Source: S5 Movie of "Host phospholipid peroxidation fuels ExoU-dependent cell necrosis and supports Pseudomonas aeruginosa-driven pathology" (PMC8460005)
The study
The authors examine how ExoU, a phospholipase that the bacterium Pseudomonas aeruginosa injects into host cells through its type 3 secretion system, affects host cells. They compare bacteria with and without exoU, with and without ferrostatin-1, an inhibitor of lipid peroxidation.

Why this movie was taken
It is one of six matched movies (uninfected, exoU-expressing or exoU-deficient bacteria, each with or without ferrostatin-1). This one shows immortalized mouse bone-marrow-derived macrophages lacking Nlrc4, infected with exoU-deficient P. aeruginosa at MOI 1 (about one bacterium per cell), without ferrostatin-1. Nlrc4-deficient cells were used because strains without ExoU can activate the NLRC4 inflammasome in macrophages. Single panel: cells in grey, apparently transmitted light; green is SYTOX green, a dye used to report plasma membrane permeabilization (cell death). The printed label runs from time point 1 to 57; one time point is 150 s, so about 140 min in all. The delay between adding bacteria and the first frame is not stated. No scale is given.

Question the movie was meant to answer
Do the macrophages change in shape or take up SYTOX green during this infection, and if so when and how many?

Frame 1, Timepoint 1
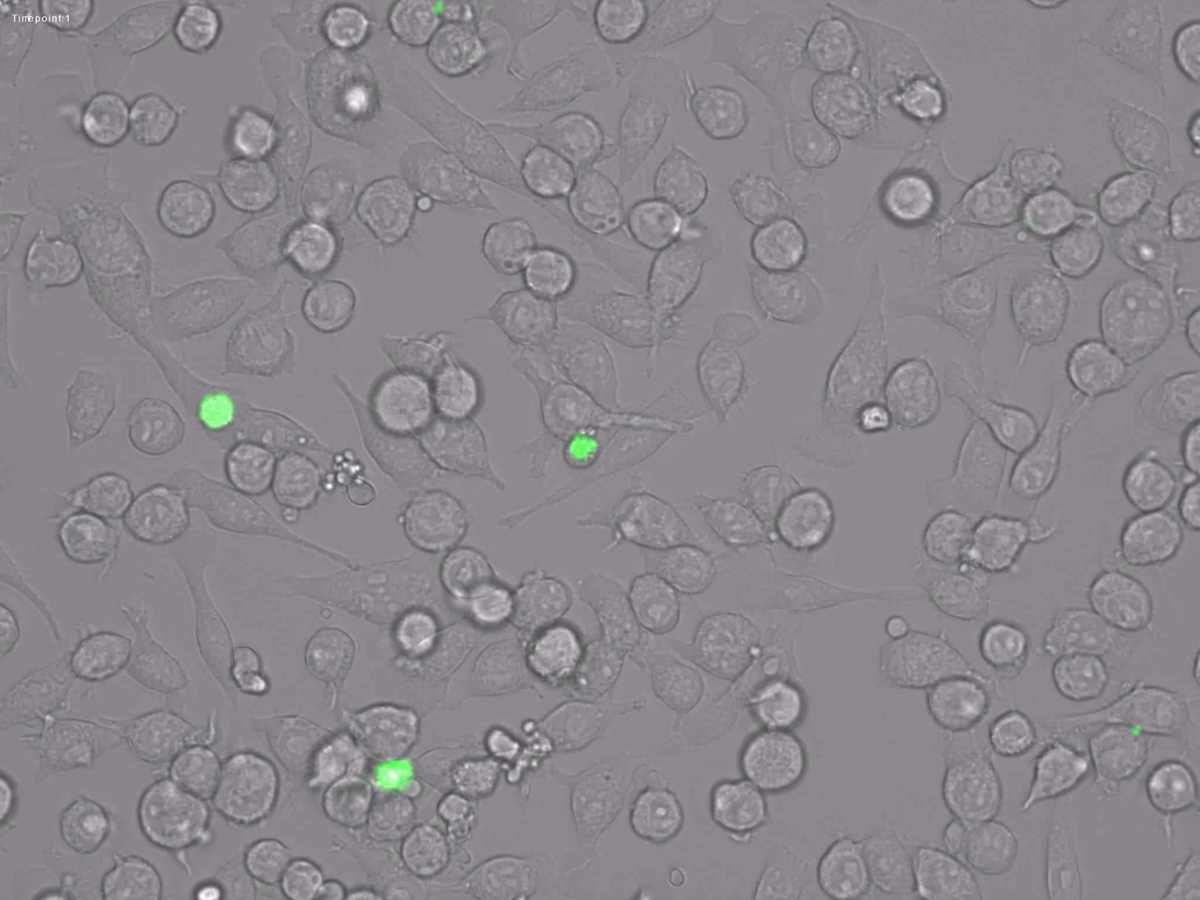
These are mouse macrophages, phagocytes that crawl over the substrate, ruffle, and engulf bacteria. A living macrophage's intact plasma membrane excludes SYTOX green, which shines only after it reaches nucleic acid, so the dye reports cells whose membrane has failed. Here P. aeruginosa lacks the phospholipase ExoU but, as far as we are told, can still dock and inject other effectors through its type 3 secretion needle. Normally NLRC4 would sense the injected needle or flagellin proteins and trigger rapid pyroptosis; deleting Nlrc4 removes that route, so the movie asks what infection does to macrophages without either ExoU or this inflammasome.

At the start the population is largely alive: of well over a hundred macrophages, many are flat or spindle-shaped with long processes, others are rounded but smooth-edged, and nearly all exclude the dye. The rounded ones may be loosely attached or dividing, so rounding alone is not evidence of injury. Only three bodies are strongly SYTOX-positive, with a few tiny specks that are probably debris. Clusters of dye-negative vesicles resemble apoptotic fragments. This is probably background death in the culture, though early infection cannot be excluded because the time since bacteria were added is unknown and individual bacteria are not resolved.

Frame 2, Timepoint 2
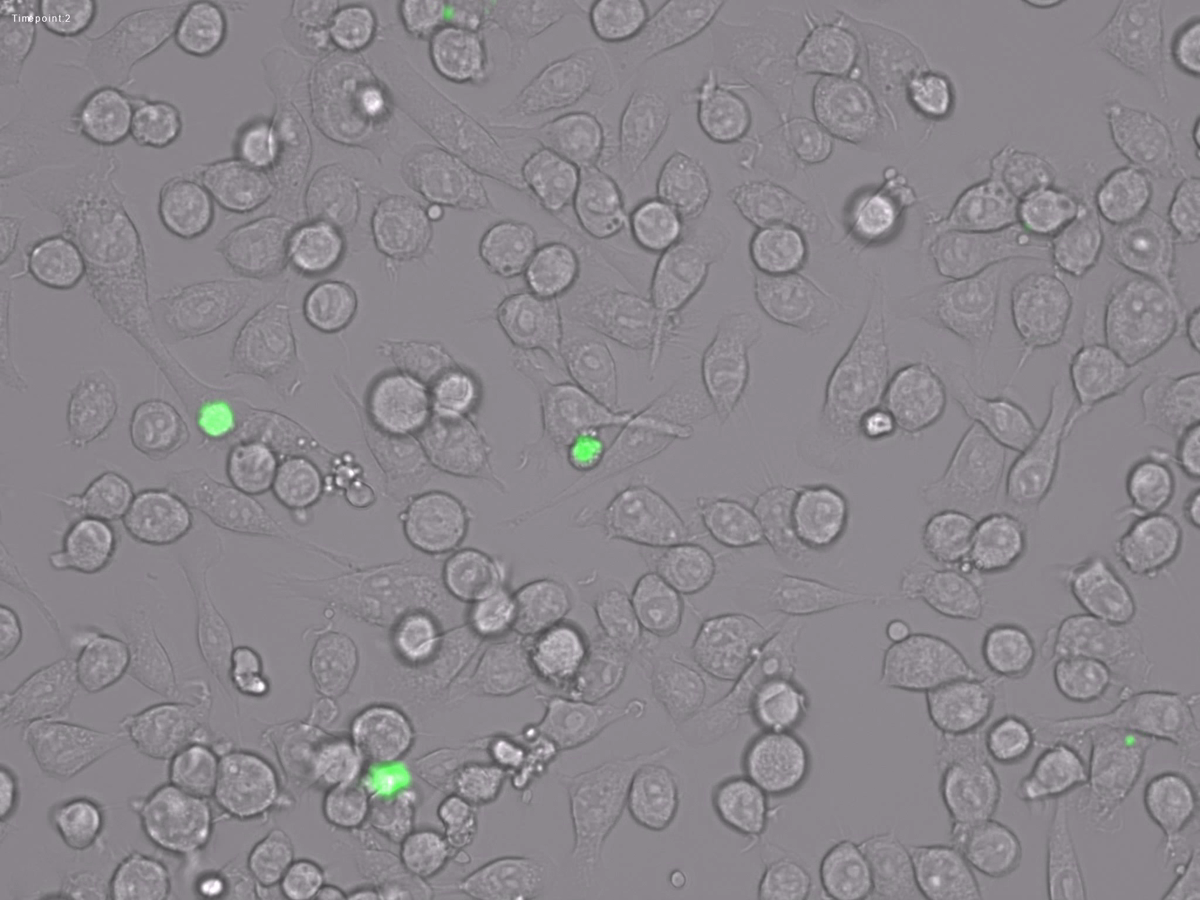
Over these 150 s the macrophages keep moving and remodelling their edges, and no additional cell clearly loses its membrane barrier. The same three bodies remain SYTOX-positive with little change in shape, which supports reading them as deaths that preceded the movie. The fragment clusters beside living cells also stay dye-negative.

The living cells change faster. In the lower left, a macrophage that had a thin tail now has a rounded lobe at that end, while others shift position, extend short processes or draw them in. Such turnover probably reflects actin assembly and actomyosin contraction, normal for phagocytes searching their surroundings, so it cannot by itself be credited to the bacteria.

One rounded, dye-excluding cell in the upper right has shifted and now carries small vesicles and fine projections on one side. These could be early blebs, retraction fibres or adhering debris; the dye shows only that its membrane has not yet become detectably permeable.

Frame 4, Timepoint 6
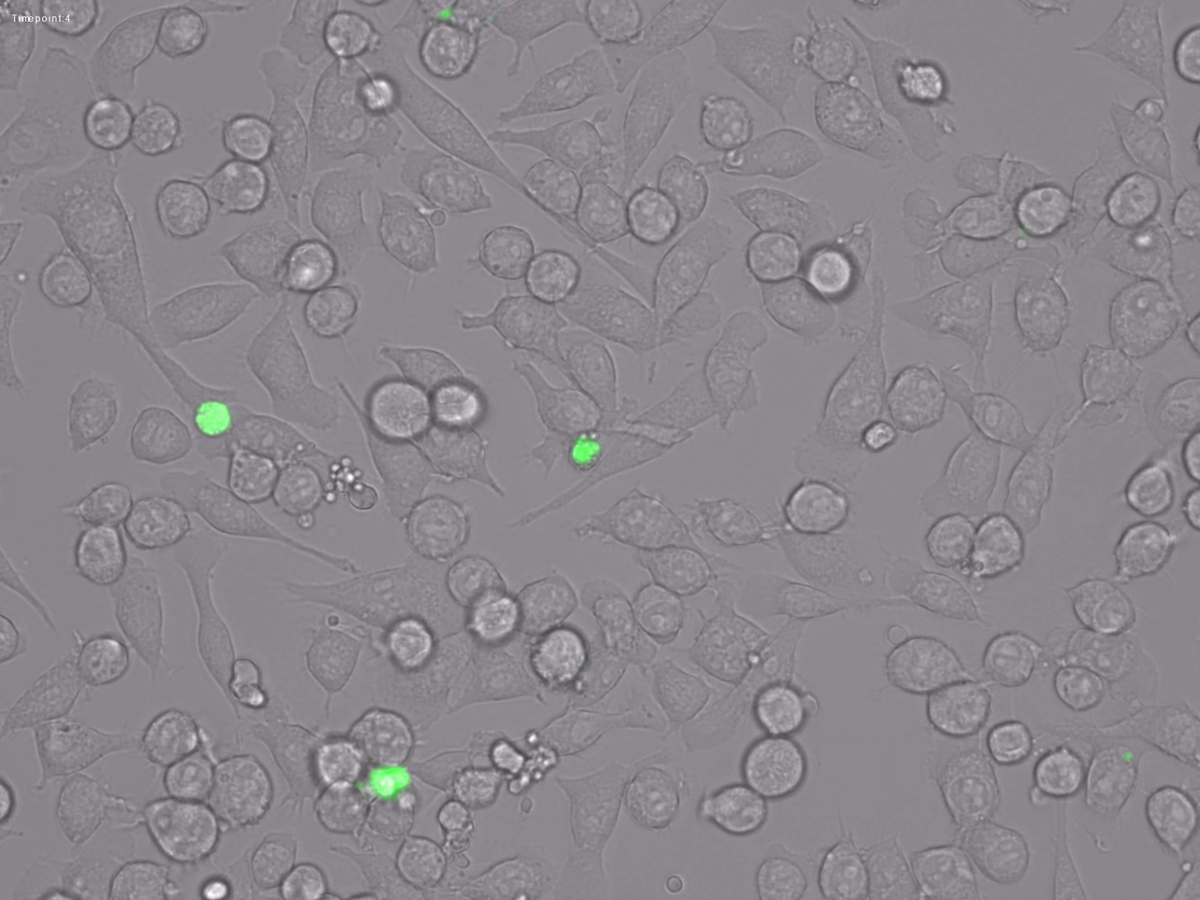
The macrophages are vigorously motile and spreading, and still hold their membrane barrier: only the same three bodies are strongly SYTOX-positive. Near the central dead body, one cell fans out a broad front while a neighbour pushes a blunt process away from the group. Farther on, a flat cell slides out from beside a rounded one and spreads as a very thin sheet. Such advances over minutes probably reflect Arp2/3-driven actin growth with new adhesions, which needs ATP and intact signalling. A focus change sharpens thin edges, so part of the apparent flattening across the field may be optical.

The vesicle-bearing rounded cell in the upper right has travelled about one cell diameter to meet a pair of neighbours, leaving small vesicles behind it. This favours trailing membrane or debris over early death blebs. By contrast, a small rounded cell near the upper right has become knobbly while excluding dye, possibly blebbing; whether it later permeabilizes will test that.

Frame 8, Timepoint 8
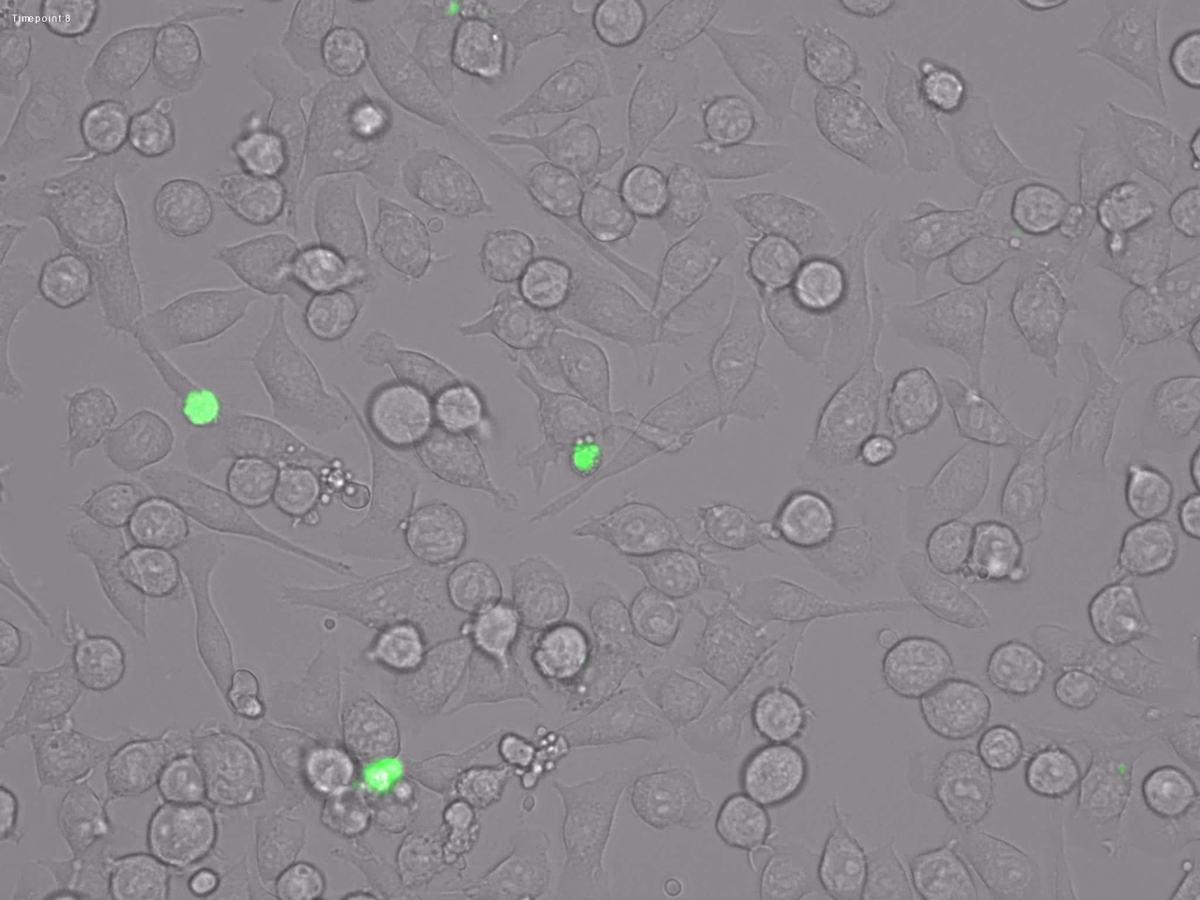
Rounded macrophages are now actively changing shape while their membranes stay sealed, which argues against reading roundness here as injury. In the clump below the centre, one bright rounded cell elongates, pushes a lobe out on one side, then drops a narrow foot toward the substrate; its neighbour grows a pointed process that persists. Probably these loosely attached cells are probing for adhesion with actin-driven protrusions. Nearby, a tailed cell reverses its taper, glides toward the lowest dead body and flattens into a thin sheet.

A rounded cell touching that body becomes rough with short projections, then smooth again. The knobbly small cell near the upper right has also become rounder and smoother without taking up SYTOX, which weakens the suggestion that it was blebbing toward death. Still only the original three bodies are strongly positive, so no new lysis is visible over this interval, about 10 min, since the earlier frame's printed label reads 4, not 6.

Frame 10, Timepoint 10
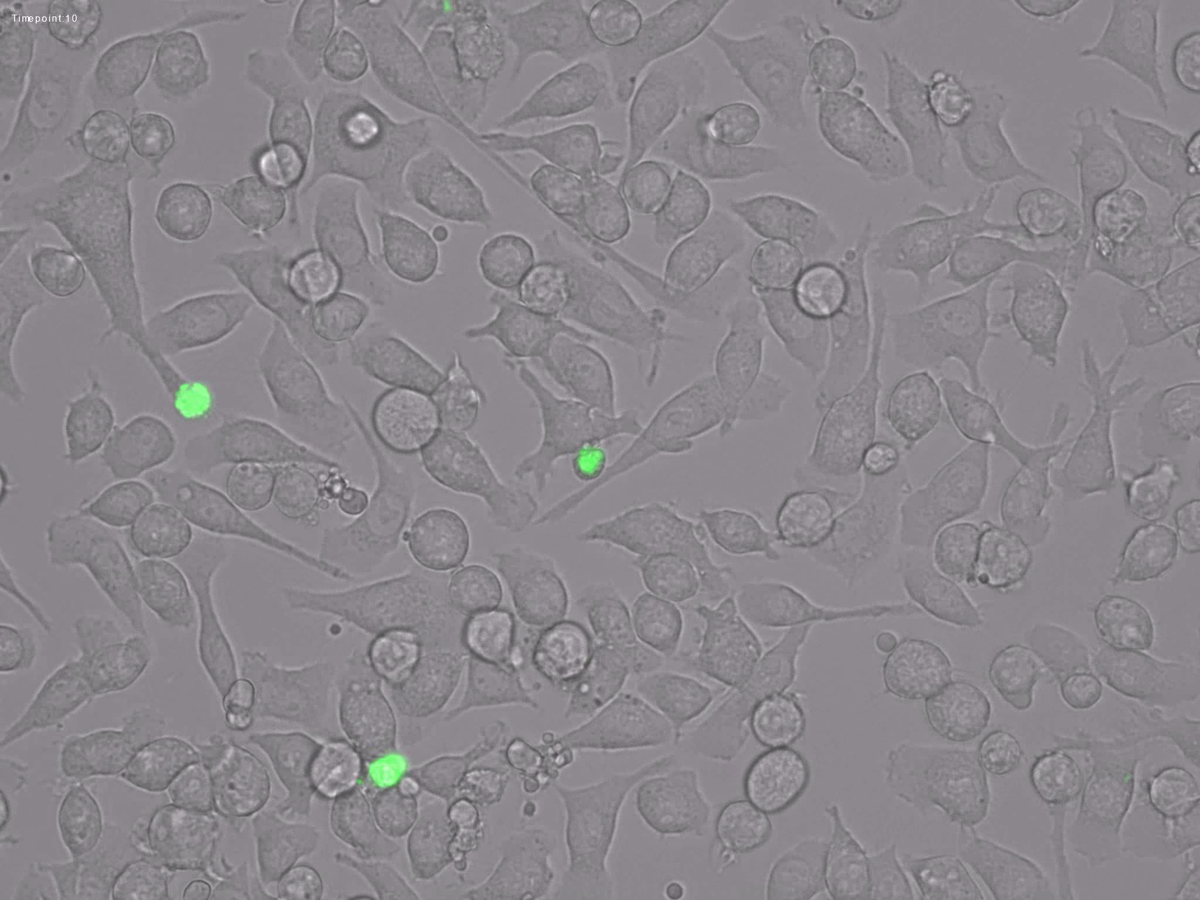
The macrophages are still remodelling their actin and adhesions on a minute scale while their membranes stay sealed: about 22 min into the movie, only the original three bodies are strongly SYTOX-positive. The rounded cell touching the very large round one left of centre becomes oval, then loses its smooth outline and puts out pointed projections. The cell just below it grows a rounded lobe at its tapered end, which then broadens into a ruffled foot. Probably new adhesions let actin assembly convert a rounded edge into a spreading one, although another focus shift sharpens thin margins and exaggerates flattening elsewhere.

The small rounded cell near the upper right is knobbly again and still excludes dye. My earlier reading of its smoothing as evidence against death was too strong: its surface fluctuates, so reversible blebbing, ruffling, or early apoptosis with an intact membrane all remain possible.

Overall, no injury that can be credited to infection is visible yet.

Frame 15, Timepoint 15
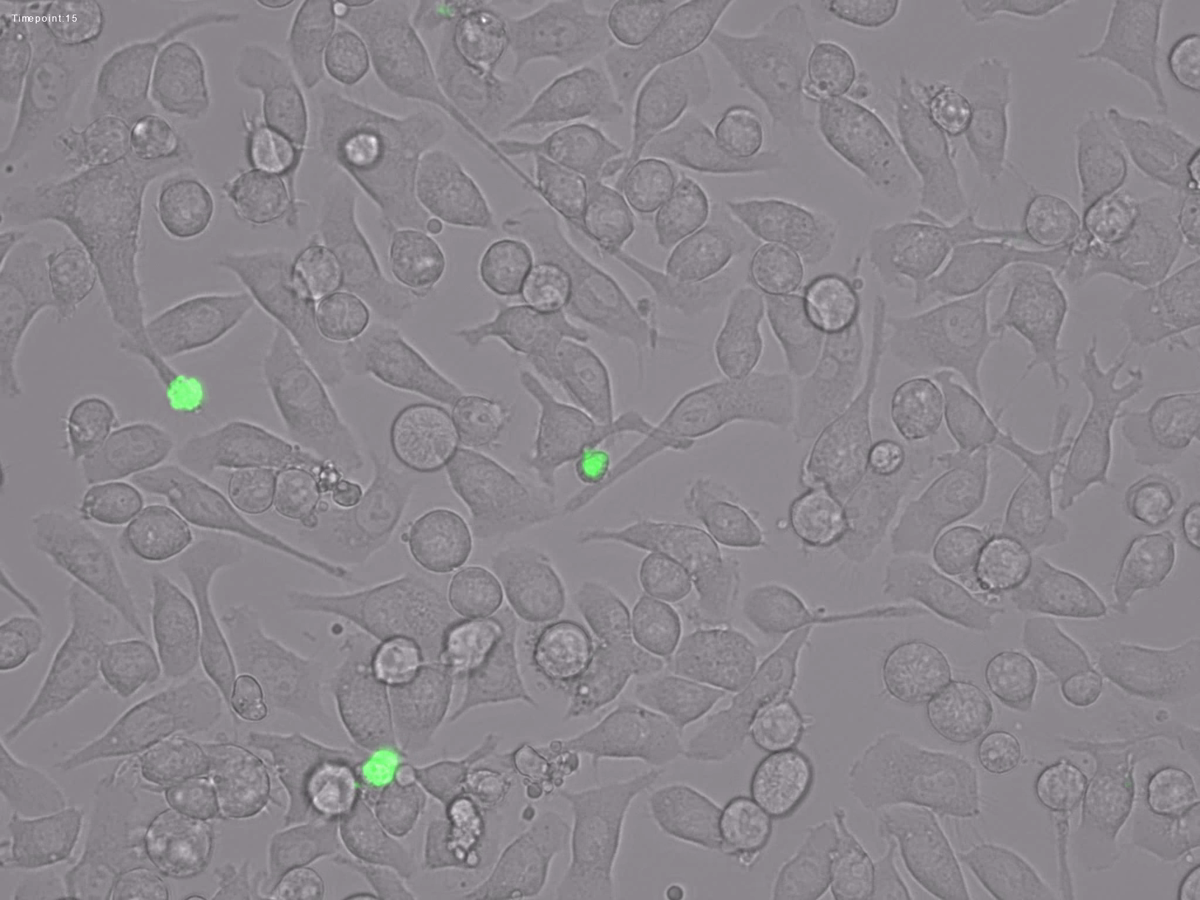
The macrophages keep converting between rounded and extended shapes without losing their membrane barrier: about 35 min into the movie, the same three bodies are the only strongly SYTOX-positive ones. In the clump below the centre, the bright cell first rounds up, then elongates toward its neighbour and swings to a new angle before broadening. The neighbour meanwhile stretches and rounds again, and a thin strand now runs between the two. Such reversible deformation over minutes fits actomyosin contraction alternating with actin-driven protrusion, and is hard to reconcile with a dying cell. The strand could be a filopodium or a retraction fibre.

The cell beside the very large round one continues to lower itself into a ruffled, spread shape. The large cell stays smooth and round; it could be mitotic or loosely attached, but no division is visible.

The knobbly upper-right cell remains rough and dye-negative, so its fate is unresolved. Nothing yet indicates progressive injury from infection.

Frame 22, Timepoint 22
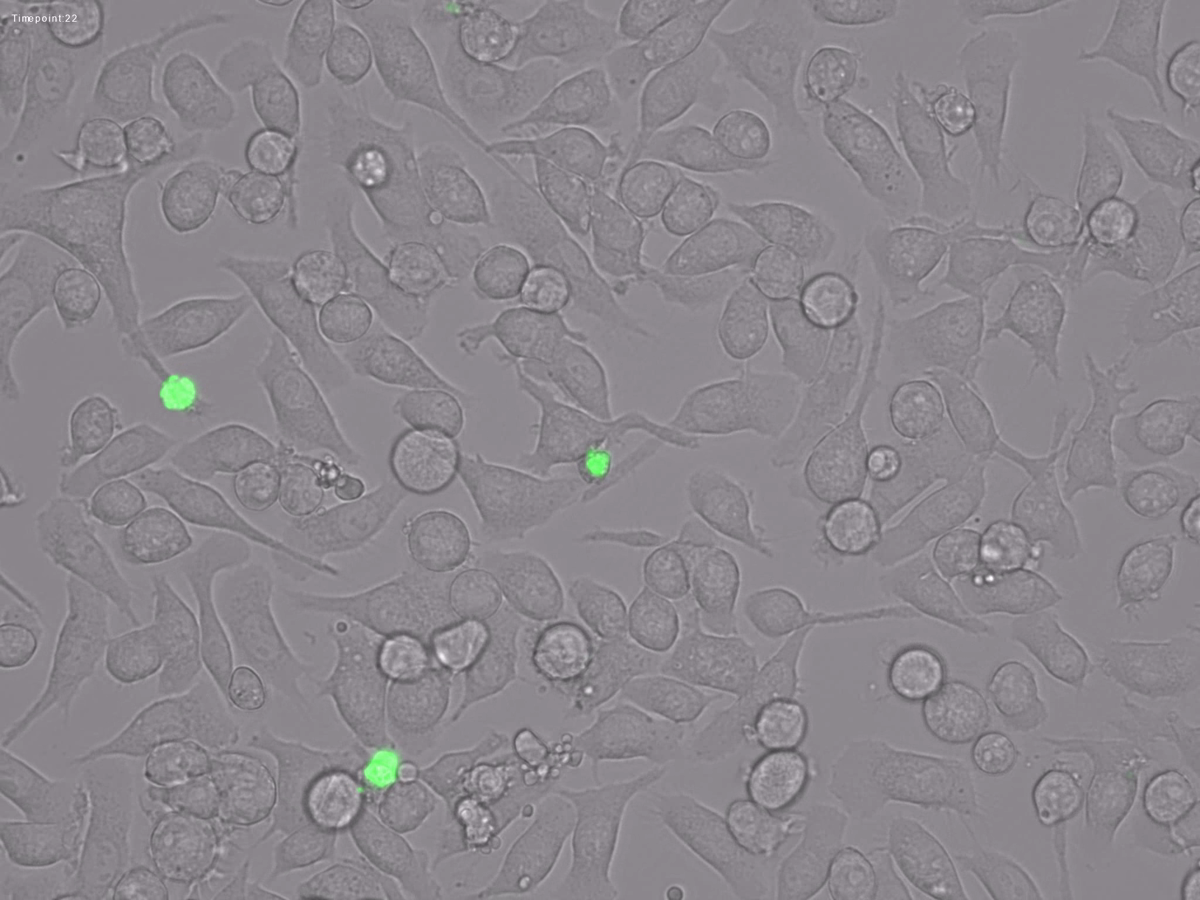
About 52 min into the movie, the macrophages still drive crawling and contact-making while keeping their membrane barrier: the same three bodies remain the only strongly SYTOX-positive ones. In the clump below the centre, the two bright cells narrow toward the dish, meet, then part while keeping pointed ends facing each other, so the contact is repeatedly made and pulled. Beside the central dead body, a long spindle cell moves its body away while its tail stays behind as a thinning, still-attached strip, probably because rear adhesions release more slowly than the front advances. The spreading cell beside the large round one advances toward that dead body. No engulfment of any dead body is visible.

Two cells deserve following. In a rounded pair right of centre, one becomes irregular and bright vesicles collect around it. In the upper left, a refractile body over a flat cell now holds several globules: perhaps an engulfed corpse, or a cell fragmenting. Both exclude dye, so early apoptosis is possible but unproven, and neither shows an effect of the bacteria.

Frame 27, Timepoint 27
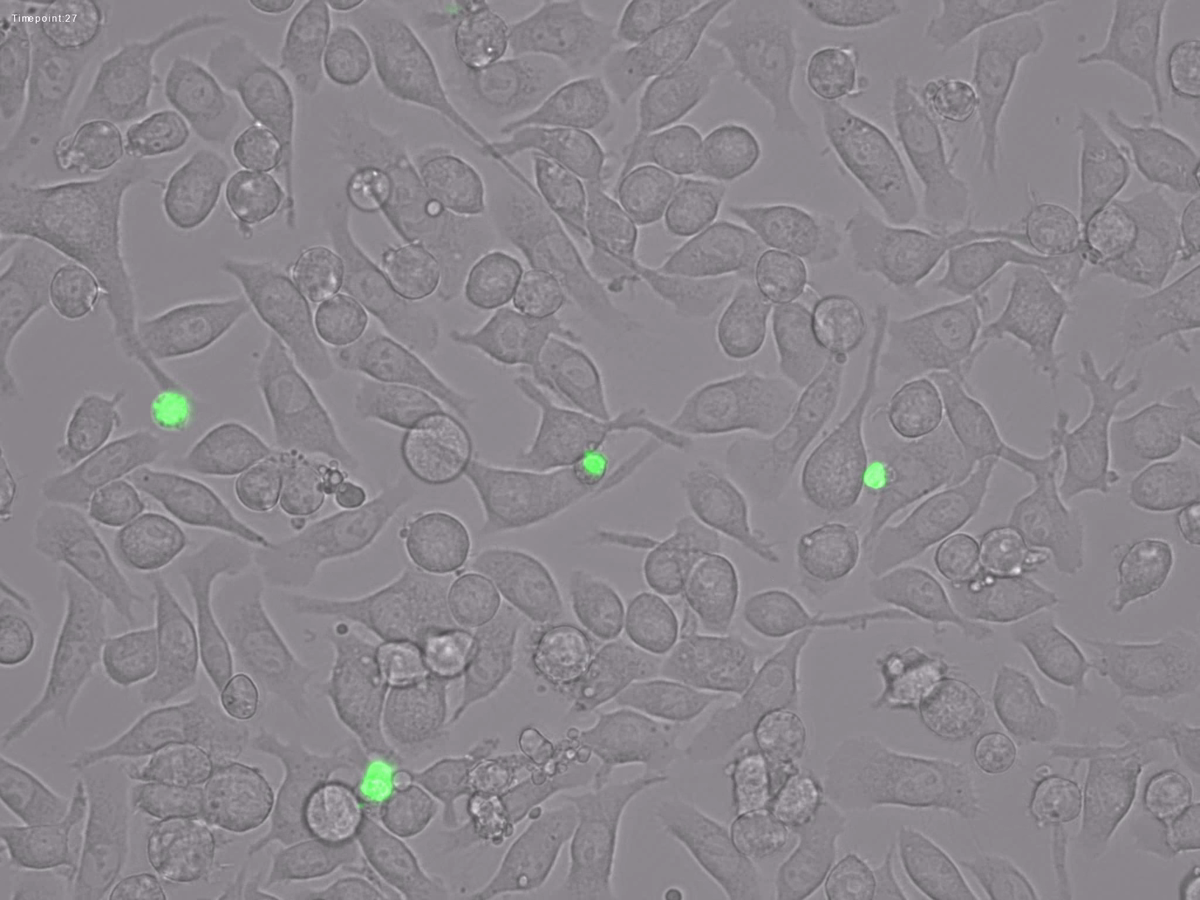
One macrophage divides here, and a separate small body shows the first new loss of membrane integrity in this movie. Among stacked round cells right of centre in the lower field, one elongates at about 55 min, pinches across its middle by about 57 min and lies as two blebbing, dye-excluding daughters by 60 min. That speed fits anaphase followed by cytokinesis, presumably driven by an actomyosin ring. A smooth round cell nearby becomes densely blebbed over the same minutes and still excludes dye about 10 min later; it does not split, so its cortical contraction could be apoptotic or reversible.

The small rounded body beside the pear-shaped macrophage right of centre shows a SYTOX speck by about 57 min, then fills strongly within one or two time points, making four strongly positive bodies. It has been compact and refractile since the first frame, so it was probably a shrunken, dying cell whose membrane fails only now. One such body among over a hundred cells cannot be credited to the bacteria.

The bands crossing the very large round cell and the one beside the lowest dead body run on from the margins of flat neighbours, so they are probably those margins seen through the round cells rather than metaphase plates.

